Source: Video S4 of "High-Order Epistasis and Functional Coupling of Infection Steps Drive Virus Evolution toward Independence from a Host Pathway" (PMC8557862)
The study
The author takes mutations found in poliovirus adapted to human cells lacking the host lipid kinase PI4KB, and tests how they, singly and in combination, affect different steps of infection.

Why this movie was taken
It is part of the time-lapse measurement of infection kinetics. Human rhabdomyosarcoma (RD) cells, here most likely PI4KB-knockout ("set2"; the cell type is not printed in the frames), were infected at an MOI of 10 with poliovirus pseudovirus whose capsid-coding region is replaced by EGFP. Green is EGFP made from the viral replicon and marks infected cells; grey is phase contrast. Two panels: top, 3A-R54W mutant; bottom, 2B-Q20H+3A-R54W double mutant. Images every 15 min at 37°C; the printed clock, read as h:min, runs from 00:00 to 23:45. Scale bar 50 µm.

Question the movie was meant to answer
When do EGFP-positive cells appear with each mutant, how does their number change over a day, and does adding 2B-Q20H to 3A-R54W make a difference?

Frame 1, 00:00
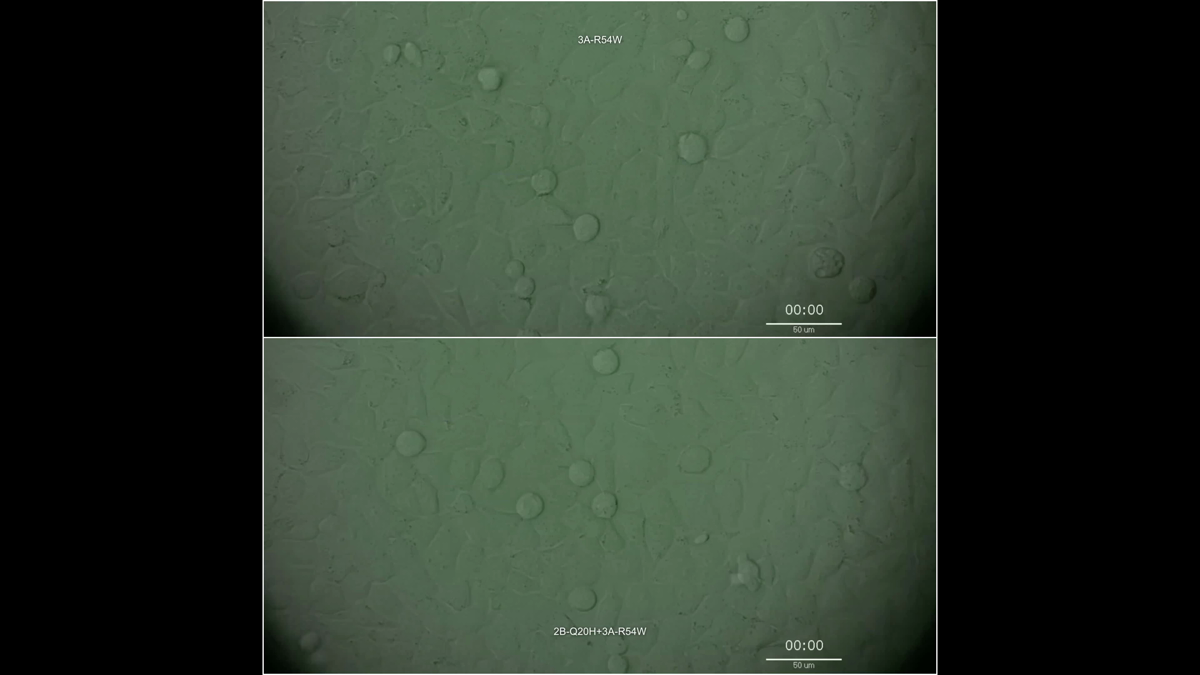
These are human RD cells lacking PI4KB, just infected with a poliovirus replicon packaged in a capsid it cannot encode. The capsid delivers the RNA through the poliovirus receptor, and ribosomes translate it into a polyprotein that viral proteases cut, releasing EGFP in place of capsid proteins. Replication on remodelled host membranes then multiplies the templates, so bright EGFP reports largely amplified RNA. No infectious progeny form, so later-lighting cells should reflect slower replication in cells already entered, not spread.

Normally PI4KB makes PI4P on these membranes, which draws in OSBP and cholesterol [PMC4888891]. Without it wild-type replication fails: in the paper's parallel recording of PI4KB-lacking cells, the wild-type replicon gives no visible EGFP in a day. 3A and 2B are both replication proteins in which mutations resisting PI4KB and OSBP inhibitors arise [PMC13186352]; the experiment asks whether 2B-Q20H helps 3A-R54W bypass the missing lipid supply sooner or in more cells.

At present no cell in either panel has accumulated detectable EGFP: the even glow is background, shared by cells and the gaps between them. Both monolayers are nearly confluent, flat and spread. The scattered round cells predate any plausible viral damage; smooth ones, some paired or held by thin fibres, are probably dividing or loosely attached, while a vesiculated one under 3A-R54W and a knobbly, blebbed one under the double mutant may be dying. Rounding alone therefore cannot mark infection here.

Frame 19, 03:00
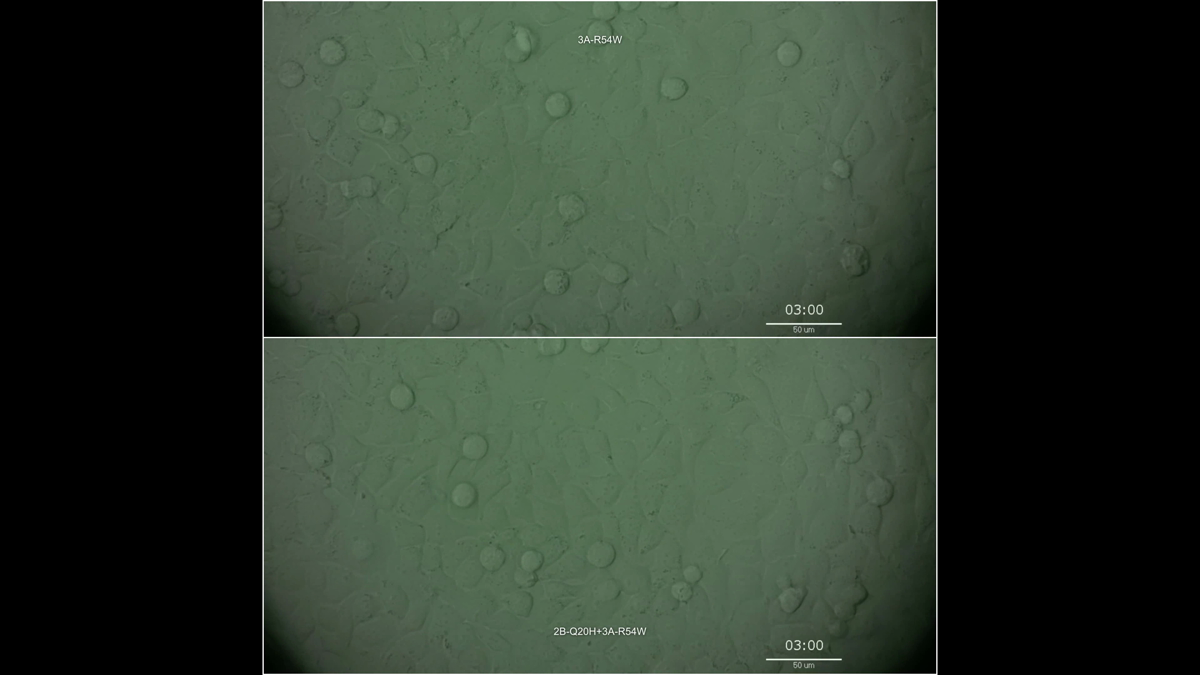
The infection remains in its silent phase: three hours on, no cell under either mutant has EGFP distinguishable from the shared background. Incoming genomes are probably being uncoated and translated, with the first 2B, 3A and polymerase starting to build replication sites, but too few RNA copies exist to make detectable reporter. The movie cannot yet separate slow entry from slow replication, or one mutant from the other.

Meanwhile the host cells keep dividing. Under the double mutant, one cell rounds up within the first quarter hour, is replaced by a small adjoining pair by 00:45, and the pair has largely respread by 01:15. At 01:45 a large round cell carries a central band, probably its metaphase plate. This turnover strengthens the mitotic reading of smooth round cells and suggests that viral shutdown of host functions has not yet stopped these cells. The somewhat more numerous round cells in both panels are therefore not evidence of cytopathic effect. The vesiculated cell under 3A-R54W stays round and intact.

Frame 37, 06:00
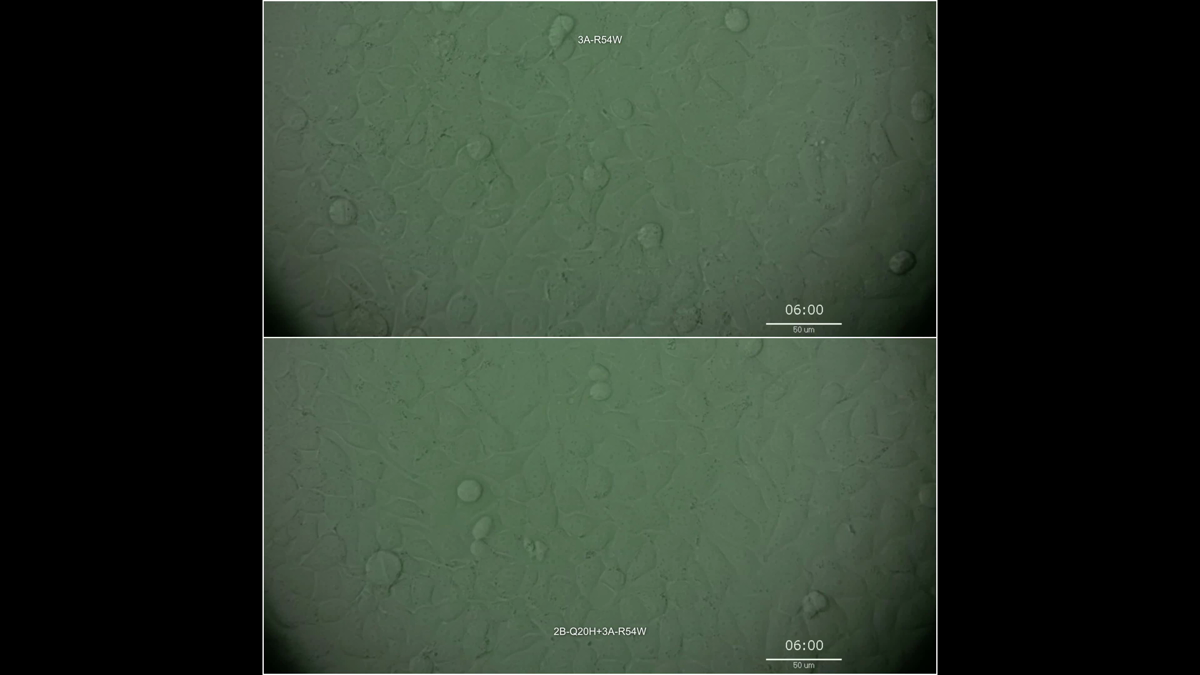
Neither mutant has produced detectable EGFP by six hours; the glow still crosses cells and gaps alike. In the paper's parallel recording of PI4KB-expressing RD cells, the same two mutants already show EGFP by about 04:00 and many positive cells by now. The silence here therefore reflects slow establishment of replication sites without PI4KB, not slow entry of these particles or a weak reporter. No effect of 2B-Q20H can yet be seen.

The host cells keep cycling. Under 3A-R54W, a round cell gives way to two daughters between 03:45 and 04:00. Under the double mutant, a round cell is replaced by a pair by 06:00, while a larger cell, round since about 05:15, carries a faint central band, probably a metaphase plate. Rounded cells are now fewer in both panels as many respread, the opposite of spreading cytopathic effect. Another double-mutant cell stays round throughout, long for mitosis, so it may be arrested or poorly attached.

The vesiculated 3A-R54W cell becomes irregular and blebbed around 04:30–05:00, then compacts: probably death that began before viral damage was plausible.

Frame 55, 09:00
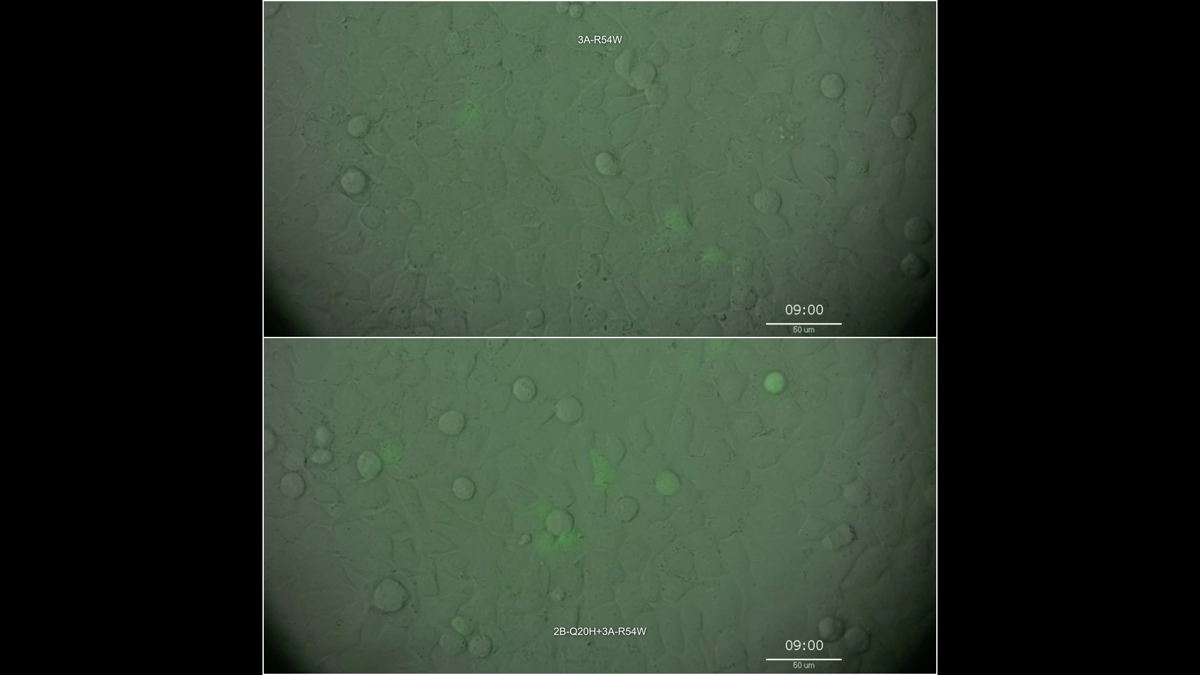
Replication has crossed the reporter threshold in a few cells: after about seven silent hours, they now hold enough amplified viral RNA to make visible EGFP. In the double mutant a faint patch emerges around 07:00–07:30 and is clear by 08:00. The first 3A-R54W cell rises above background at about 07:30 and is clear by 08:15, so the very first cells differ by half an hour at most. By 09:00 about three cells glow weakly under 3A-R54W, against about seven, some brighter, under the double mutant, whose summed EGFP is nearly four times higher. This fits 2B-Q20H helping replication sites become productive in more cells early, but one field and so few cells cannot settle it. Most cells remain dark, so onset varies widely from cell to cell despite the high MOI; in single HeLa cells, too, differences in poliovirus kinetics were traced largely to early replication steps [PMC8100109].

EGFP appears in flat cells and, under the double mutant, in two cells that were already round, one with a central band at 08:30. Viral translation can probably proceed through mitosis, although their thickness also intensifies the signal. Most round cells are EGFP-negative, so their increase is not clear cytopathic effect. The large double-mutant cell with a presumed metaphase plate at 06:00 is still undivided, suggesting arrest.

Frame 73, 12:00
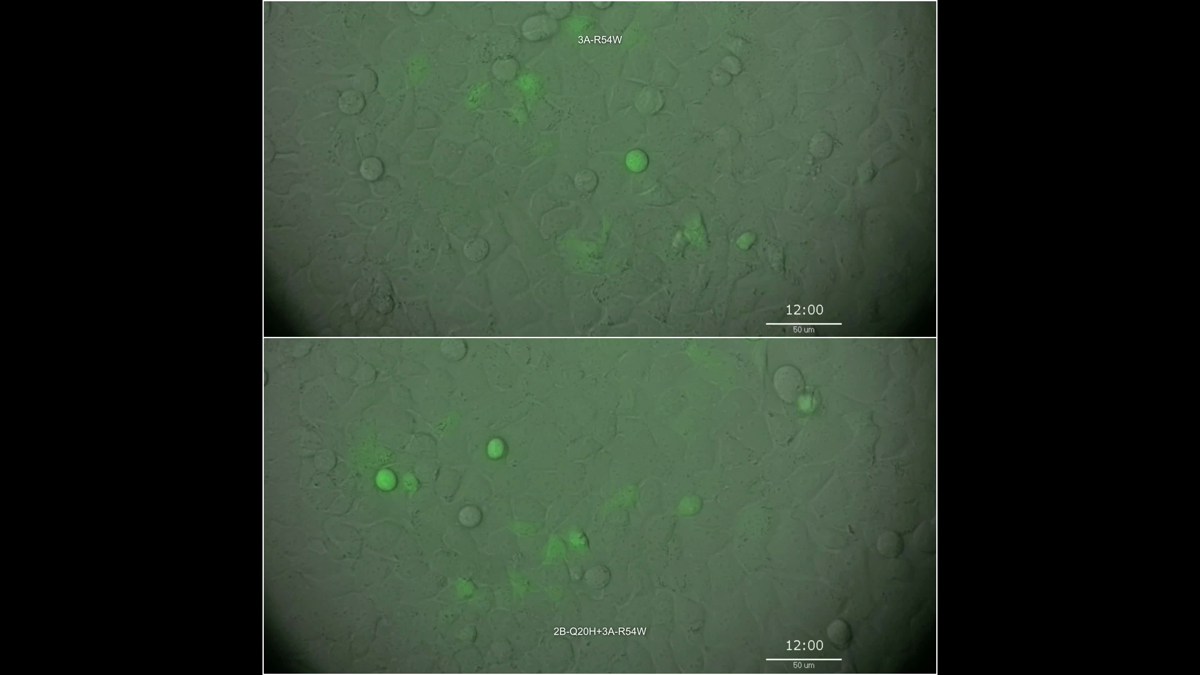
Viral RNA amplification is now crossing the EGFP threshold in more cells under both mutants, and some early-lighting cells are collapsing. 3A-R54W rises from about three to about eleven EGFP-positive cells, the double mutant from seven to about fourteen. The double mutant's lead in summed EGFP narrows from nearly four-fold at 10:00 to about 1.4-fold, but 3A-R54W is following roughly an hour to two hours behind. 2B-Q20H so far hastens productive replication more than it sets who can support it, though one field each is thin evidence.

Under the double mutant, a flat EGFP-positive cell retracts between 09:15 and 10:45 into a small compact body. A 3A-R54W cell does likewise, lighting flat first and rounding by 11:30. That order points to viral cytopathic effect, probably through protease damage to host functions and adhesion. In both panels other cells were round before lighting, then brightened and shrank, which concentrates EGFP and exaggerates apparent synthesis.

The large presumed metaphase cell disappears between 09:15 and 09:30, leaving flattened outlines where it stood, after about four hours round. It was therefore probably delayed in mitosis rather than permanently arrested.

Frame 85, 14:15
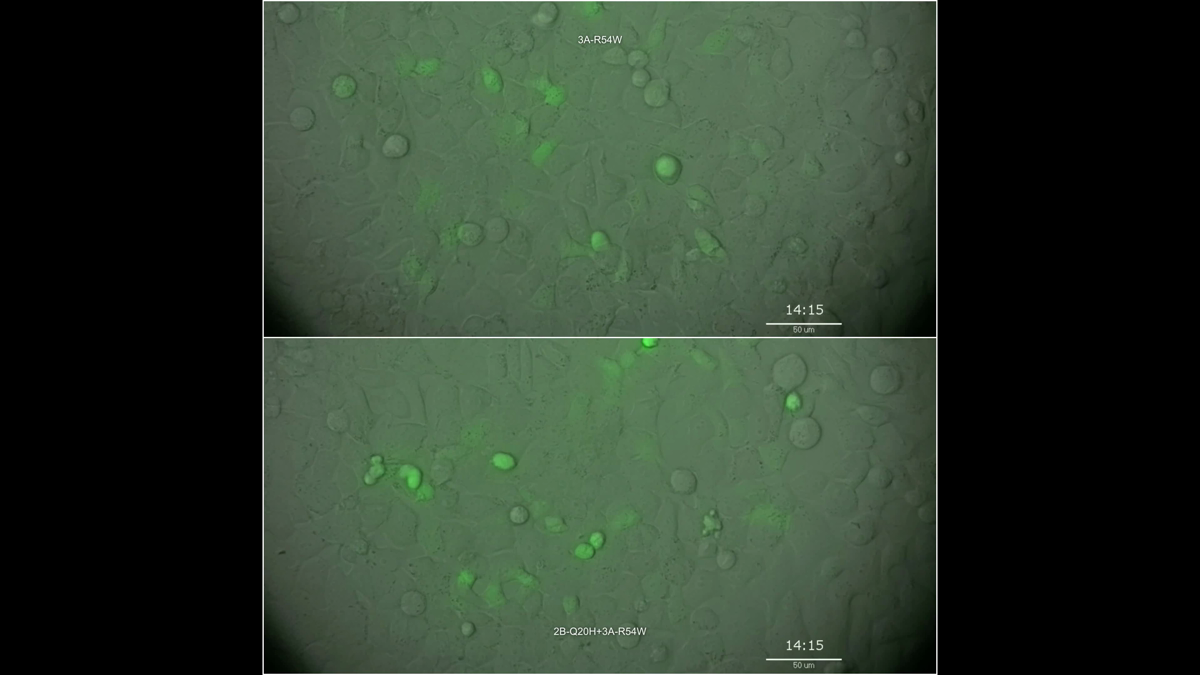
EGFP output is still recruiting cells under both mutants. 3A-R54W rises by about half, to seventeen to twenty positive cells, many still flat and dim; the double mutant reaches a similar or slightly higher number, with more bright, compact ones and about 1.5 times the summed EGFP, a level 3A-R54W has not reached. This supports 2B-Q20H advancing onset and raising EGFP output more than the number of cells that support replication.

Under the double mutant, a dim flat cell holds its shape through 13:00, rounds by 13:15 and splits into lobes by 14:00; another positive cell collapses into a blebbed cluster by 13:30. Neither brightens as compaction should make it do, and the cluster's total EGFP slips by about a quarter, so synthesis has probably stopped, perhaps with slight leakage, while most of the protein is retained. Such blebbing resembles apoptosis, which poliovirus usually restrains in productive infection but can trigger when replication is impeded. Other cells round smoothly instead: two central neighbours do so in turn, and a 3A-R54W cell contracts by 13:15.

An EGFP-negative double-mutant cell becomes a pair by 12:30, so cells without detectable EGFP still divide.

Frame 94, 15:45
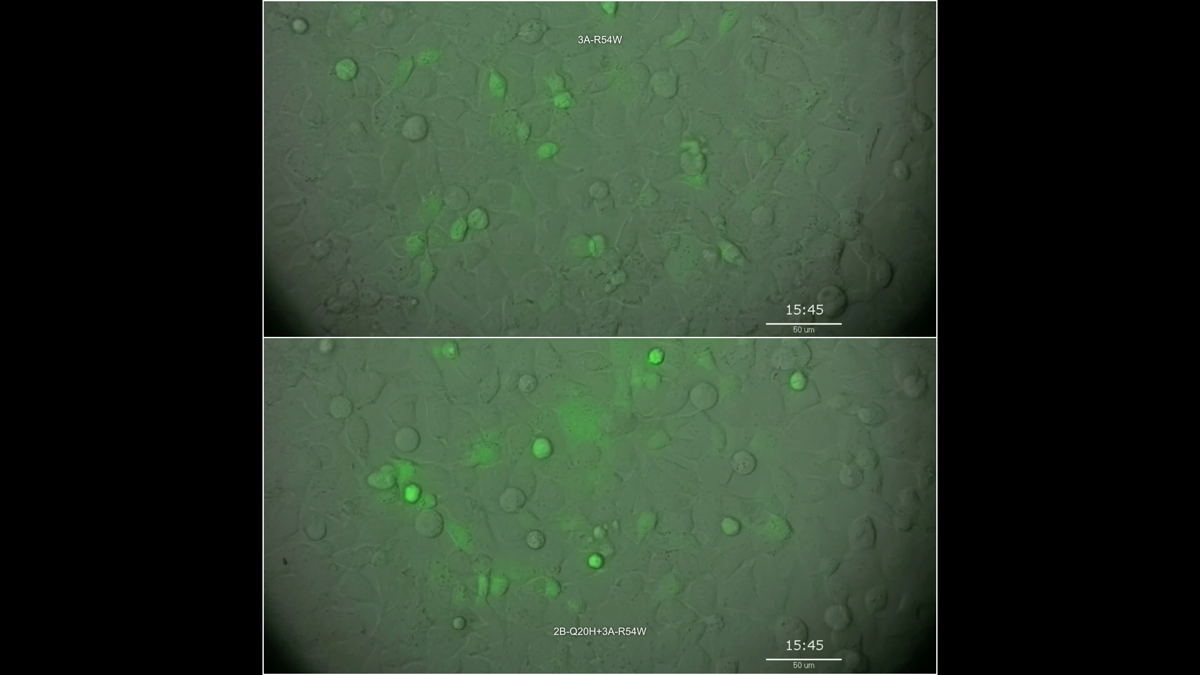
New cells are still lighting under both mutants while those lit earlier die, and the double mutant now pulls ahead in EGFP output. Positive cells rise from about seventeen to twenty-three under 3A-R54W and from twenty to the high twenties under the double mutant, whose summed EGFP climbs by half to about twice that of 3A-R54W. A broad flat double-mutant cell, nearly dark at 14:15, accounts for part of the gain as it slowly brightens. 3A-R54W also shows cell damage: a bright round cell breaks into pale blebs by 15:00–15:15, and several flat positive cells contract.

Of the two central double-mutant neighbours, one stays compact and bright while the other fades almost to background between 14:30 and 15:15, far faster than EGFP turnover and best explained by membrane rupture. Pale fragments lie beside them by 15:30, from it or an adjacent dim cell.

The two blebbed double-mutant cells become smoother bodies, the lobed one by about 15:00 and the cluster by 15:15, and both still hold EGFP. Blebs probably retract or merge as the cortex weakens.

An EGFP-negative double-mutant cell appears to divide at 14:45, and new large round negative cells are probably mitotic.

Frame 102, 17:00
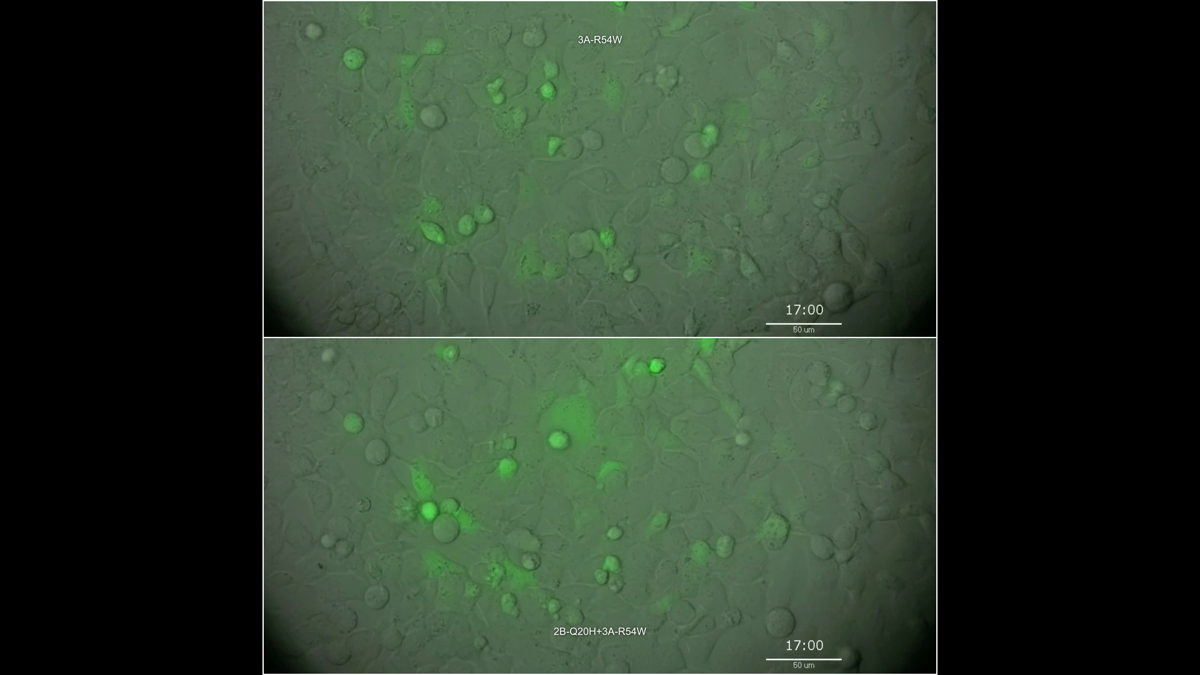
EGFP-positive cells are still accumulating under both mutants even as many collapse, and their EGFP-negative neighbours keep dividing. 3A-R54W catches up in number, from about twenty-three to thirty, level with the double mutant, yet the double mutant's summed EGFP stays about 1.6 times higher: a similar number of cells makes more reporter. Under the double mutant, one flat positive cell retracts into a bright compact body by 16:45, and two adjoining cells bleb into an irregular, paler cluster from 16:15. The broad flat cell brightens yet stays spread, so EGFP level alone does not set when adhesion fails.

A bright round double-mutant cell loses EGFP gradually, with a step down at 16:15 and a second loss to pale remains by 17:00, while the surviving central neighbour dims and becomes lobed. Both suggest leakage before integrity finally fails. The pale fragments beside the latter merge into a smoother body by 16:45, supporting bleb coalescence.

3A-R54W cells follow the same course: one blebs and then condenses bright by 17:00, and another contracts into lobes.

Two round negative double-mutant cells become pairs by 16:15 and 16:45, and a 3A-R54W cell probably divides by 17:00. However, a round double-mutant cell negative at 15:45 gains EGFP from 16:15, so my mitotic reading of such cells does not rule out infection.

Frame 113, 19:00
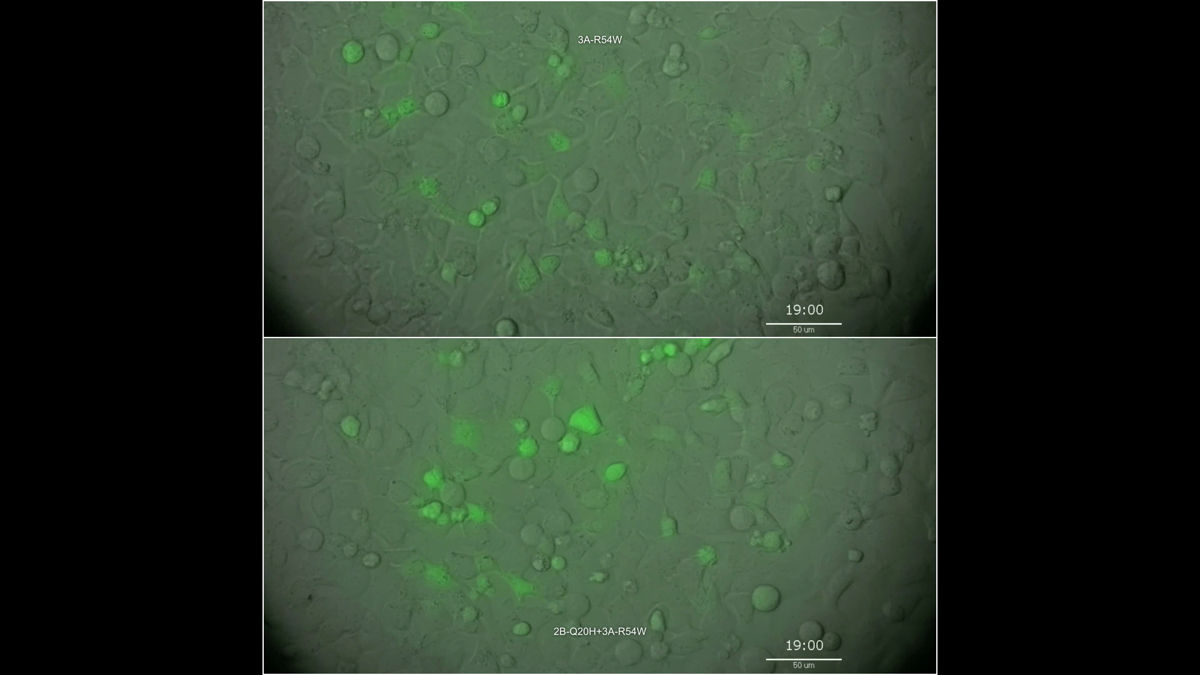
Replication and cell death are now roughly in balance, with late-lighting cells partly replacing those that collapse. About thirty positive cells remain under 3A-R54W and somewhat more, in the mid to high thirties, under the double mutant, whose summed EGFP holds at about 1.7 times that of 3A-R54W. Under the double mutant, the broad EGFP-positive cell finally retracts, quickly, between 18:30 and 19:00 into a bright wedge. Its total EGFP had levelled off by about 17:15, so the sudden brightening is mainly concentration as its adhesions fail. Two flat neighbours contract more gradually, both rounding by 18:15. Another flat cell becomes weakly positive by about 18:15, so some genomes still establish replication late.

Under 3A-R54W, a spindle-shaped positive cell rounds by 18:30 and is gone by 18:45, probably detached or lysed. Such losses mean the positive count understates how many cells were infected. A lobed cell becomes smooth by 17:45, again showing that blebs can resolve. An EGFP-negative cell blebs, rounds and lobes again, so death needs no detectable reporter; abortive infection is possible.

Large negative double-mutant cells are newly round by 19:00, probably for mitosis, but one round since about 15:45 has become faintly EGFP-positive.

